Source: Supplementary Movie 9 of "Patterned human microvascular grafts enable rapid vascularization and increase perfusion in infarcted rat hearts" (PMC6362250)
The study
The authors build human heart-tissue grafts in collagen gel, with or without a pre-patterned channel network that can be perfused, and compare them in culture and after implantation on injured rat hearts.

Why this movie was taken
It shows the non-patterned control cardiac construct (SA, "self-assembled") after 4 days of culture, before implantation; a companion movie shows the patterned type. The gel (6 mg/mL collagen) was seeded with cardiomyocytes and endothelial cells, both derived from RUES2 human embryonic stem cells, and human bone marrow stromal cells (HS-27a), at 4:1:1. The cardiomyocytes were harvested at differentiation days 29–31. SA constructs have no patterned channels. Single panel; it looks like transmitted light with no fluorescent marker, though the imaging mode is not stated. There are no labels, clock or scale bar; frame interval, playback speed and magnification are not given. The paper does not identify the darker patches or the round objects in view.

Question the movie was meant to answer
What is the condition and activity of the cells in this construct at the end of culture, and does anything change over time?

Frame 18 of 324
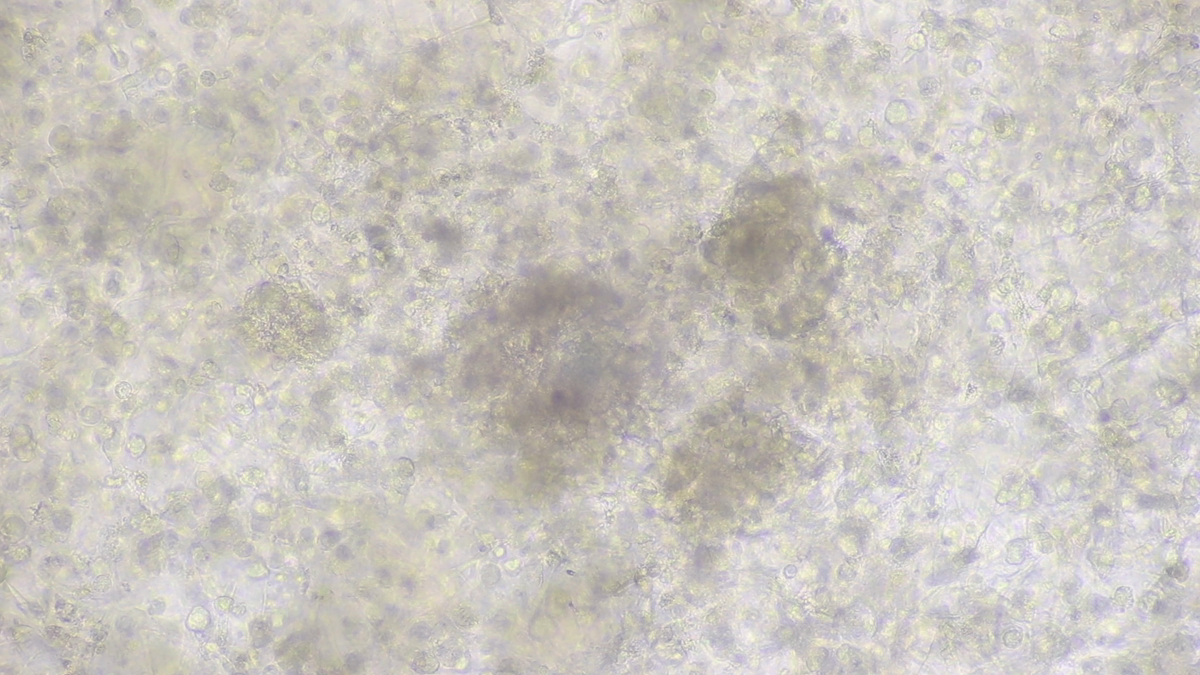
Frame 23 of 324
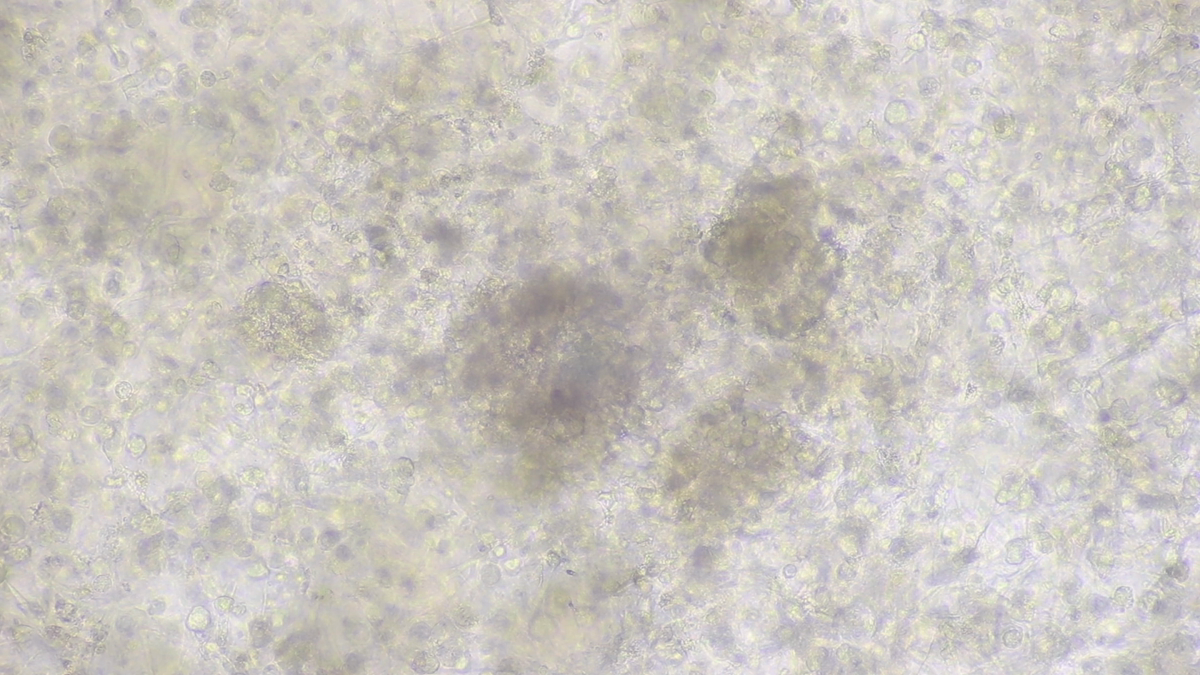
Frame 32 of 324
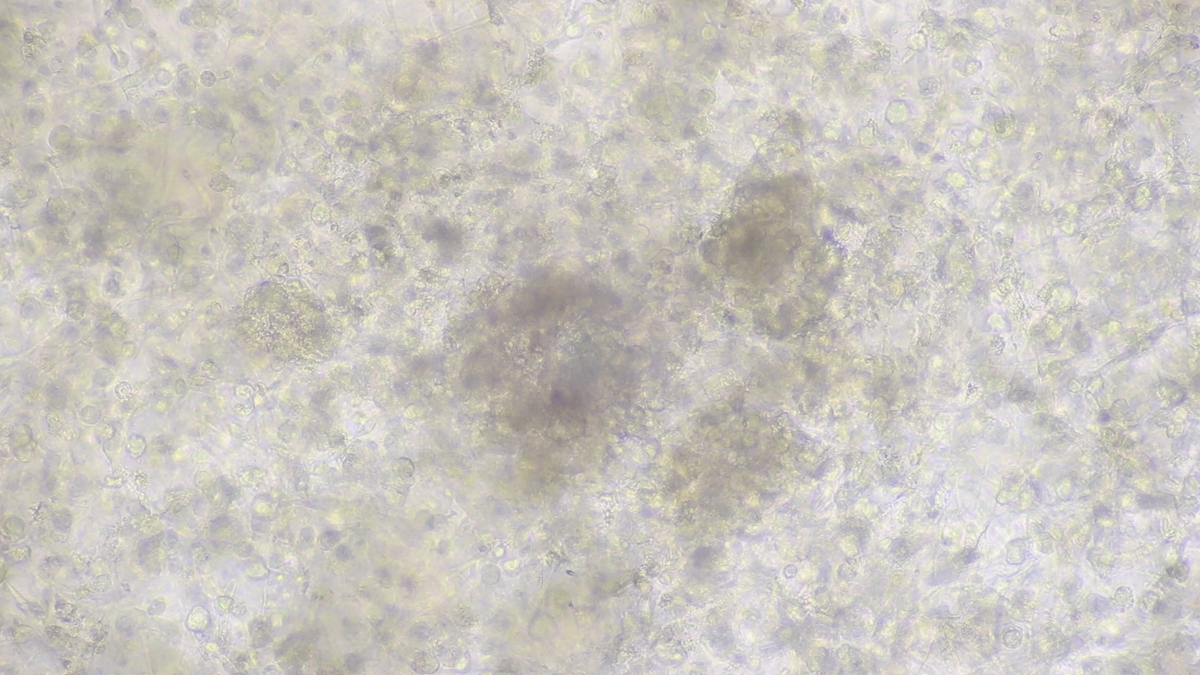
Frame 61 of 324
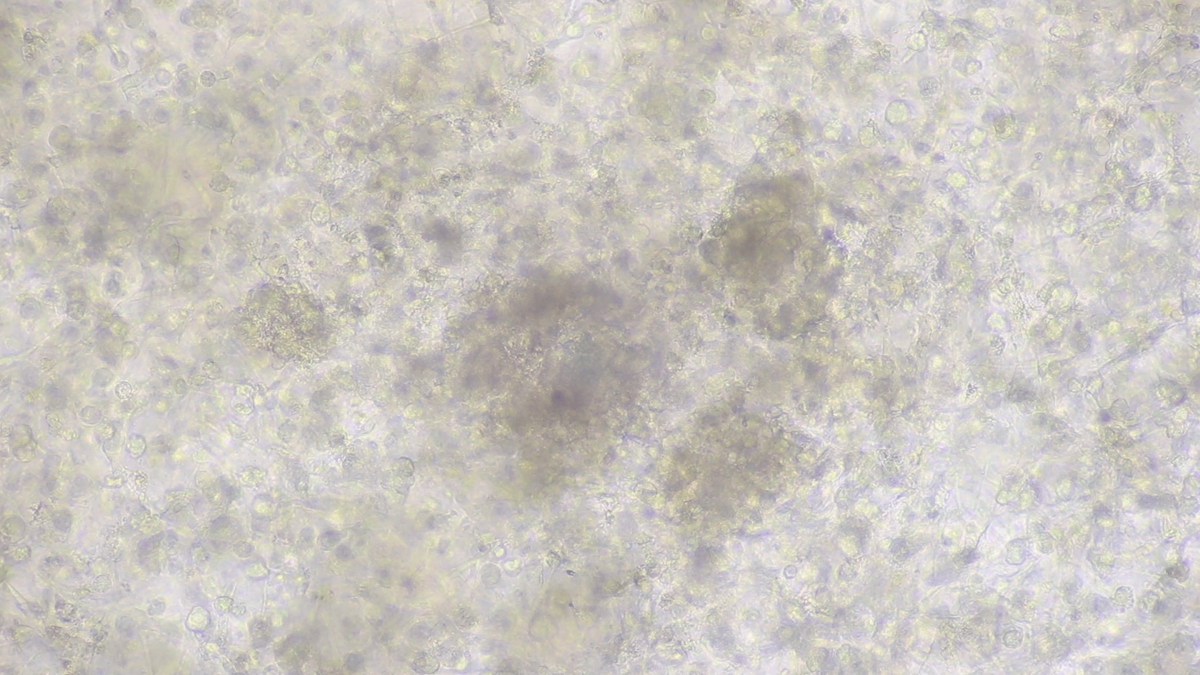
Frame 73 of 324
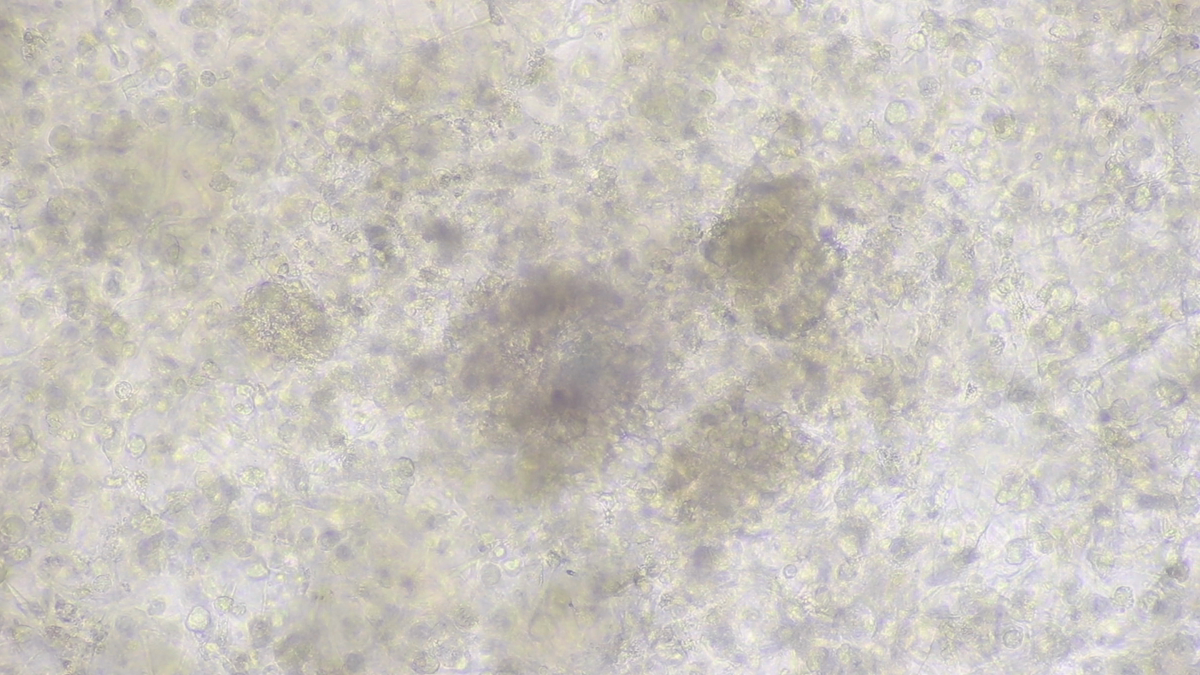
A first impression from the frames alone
Two clusters on opposite sides of the largest aggregate fire almost together while the aggregate between them is still at rest. Seen: in all seven rounds the lower and set-apart clusters start within about four frames of each other, although the largest aggregate lies between them and starts 12 to 21 frames after the lower one in the six rounds where its beat is seen. A simple contraction wave crossing from one to the other through the aggregate cannot give this order. Inference: excitation may go round the aggregate through cells outside the focal plane, both clusters may follow a hidden common source, or the aggregate's previous pull may reset both so that they mature together. Independent pacemakers with similar periods are the simplest alternative, but unlinked ones would be expected to drift apart in a longer recording.

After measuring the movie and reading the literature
Two heart-cell clumps beat loosely in step
In one gel of human heart cells, two beating clumps on either side of a larger clump contracted within about a tenth of a beat of each other in 7 of 7 beats while the larger clump was still relaxed, but they swapped the lead, and seven beats cannot show whether they are linked or merely have similar rhythms.

What cannot be tested comes first: whether the clumps are linked needs a recording of minutes, pacing, ablation or calcium imaging, and this file holds seven beats of one construct.

The gel contains clumps of heart cells that contract on their own. I measured how much each clump shrinks, not how far it moves, because the big central clump drags its neighbours. By that measure the first reader's observation is right. The set-apart and lower clumps start within 4.5 frames of each other in 7 of 7 rounds of a cycle of about 51 frames. The largest clump, lying on the line between them, starts 10-20 frames after the lower one in 6 of 6 rounds seen. While the two contract it is slightly stretched in 7 of 7 rounds, and no part of its interior contracts early. Measuring area, method and duplicated frames do not change this. A simple contraction wave through the largest clump is excluded; silent electrical conduction is not.

The suggested causes go further than the data. The two clumps are close but not tightly locked: the set-apart clump leads twice, the lower four times, with one tie; lag SD is 3.1 frames and interval correlation 0.28. In the companion construct the same method gives lag SD 0.2-0.6 and correlations 0.80-0.94. A fixed bypass or driver should look more like that. The upper clump follows the lower more steadily (6 of 7 rounds, SD 1.35), but that contrast is borderline.

Is it coincidence? Once they start close, shuffled jitter keeps them close in 25% of trials. Starting from a random phase it is 0.6-2.1%, or 4-12% after allowing for six possible pairs, so chance is strained. All four clumps also share a mean period within 2.3%, unlikely if natural rates differ by 5% or more, though separate hES clusters can match almost as well. Direct tests for resetting or attraction were not significant (p = 0.12-0.64).

The source paper says only that the constructs beat; its relevant figures and supplements show no timing. The nearest paper opened, PMC8313529, shows spheroids synchronising through a mechanical link alone; others show it by contact or through fibroblasts. Only the descriptive order of beats is left as new.

My verdict: the order is real. Similar separate pacemakers and weak shared entrainment are nearly equal explanations; a fast bypass or common source is unlikely.

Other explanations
1. Bypass around G, or hidden common source (about 12%). For: one focal plane of a construct said to be about 1 mm thick in the vascular version; cells fill the gel. Against: the lead swaps (2 vs 4, one tie) and the lag wanders by 8.6 frames; a fixed path should be steadier, as in Movie 10. No contracting strip links S and L in the plane. The contrast with L-U (SD 1.35) is only borderline: F test p = 0.04, Levene p = 0.15. A slow, unreliable path is not excluded.
2. G's pull resets both (part of weak entrainment). For: G visibly tows S and its surroundings; r = 0.73 and 0.72 as above. Against: p = 0.12 each; waits after G have SD 1.9 and 2.3, barely below plain interval SD 2.5; the S and L waits correlate only 0.38.
3. Mutual S-L attraction (part of weak entrainment). For: lag change against lag has slope -0.65; S interval against S-L lag r = -0.61. Against: a random walk gives that slope or steeper in 43% of simulations; permutation p = 0.14.
4. Passive towing mistaken for an S beat (under 2%). Against: S shrinks about 4.5% with arrows converging from all sides while G is stretched, not contracting.
5. Drift, splice or duplicate frames (under 2%): excluded as above.
6. Conduction through G cells that are excited but do not contract: cannot be tested without voltage or calcium imaging; faces the variable-lag objection of rival 1.

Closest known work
Nearest: PMC8313529 (opened passages). Two human cardiac spheroids beat independently (0.86 and 1.54 Hz) and synchronise, with irregular spells, when joined only mechanically by a plate. Same: separate human cardiomyocyte aggregates, possible mechanical link. Differs: compression by plates, natural rates known, uncoupled state measured. Left as new here: only the descriptive order, two outer clumps near-together and ahead of the clump between them, in one collagen construct.
PMC8178324 (opened passages): hES clusters, separate mean intervals 1.53-1.62 s, or 1.97 and 1.21 s in a pair that synchronised on contact and separated when cut. Differs: direct contact, no gel.
PMC3123623 (opened passages): cardiomyocyte networks joined through fibroblasts synchronise with slowed conduction and lose and regain synchrony. Differs: 2D chip.
PMC5797104 and PMC12900431 (abstract openings only): mechanical entrainment theory; phase resetting of hiPSC-cardiomyocyte spheroids.
PMC7884910 (opened passages): hESC-cardiomyocytes clump or beat without coordination on some collagen films; no timing between separate clusters.
No report of this exact order was found in eight searches of the open literature; older engineered-heart-tissue papers outside that set were not checked.

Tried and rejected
- S displacement as its beat signal: it follows G's pull.
- Extra foci along the bottom edge or far left as a visible bypass: area change small, irregular or passive.
- Part of G firing between S and L: none of its interior does.
- Lag reversion as proof of S-L coupling: 43% of random walks match it.
- Reset by G: suggestive only, p = 0.12.
- L-U lag steadier than S-L: borderline (F p = 0.04, Levene p = 0.15).
- Duplicate frames creating the synchrony: no.
- Conduction speed or rate in Hz: not given, frame rate and scale unknown.
- U-L as Wenckebach-like block: one missed beat only, a lead.

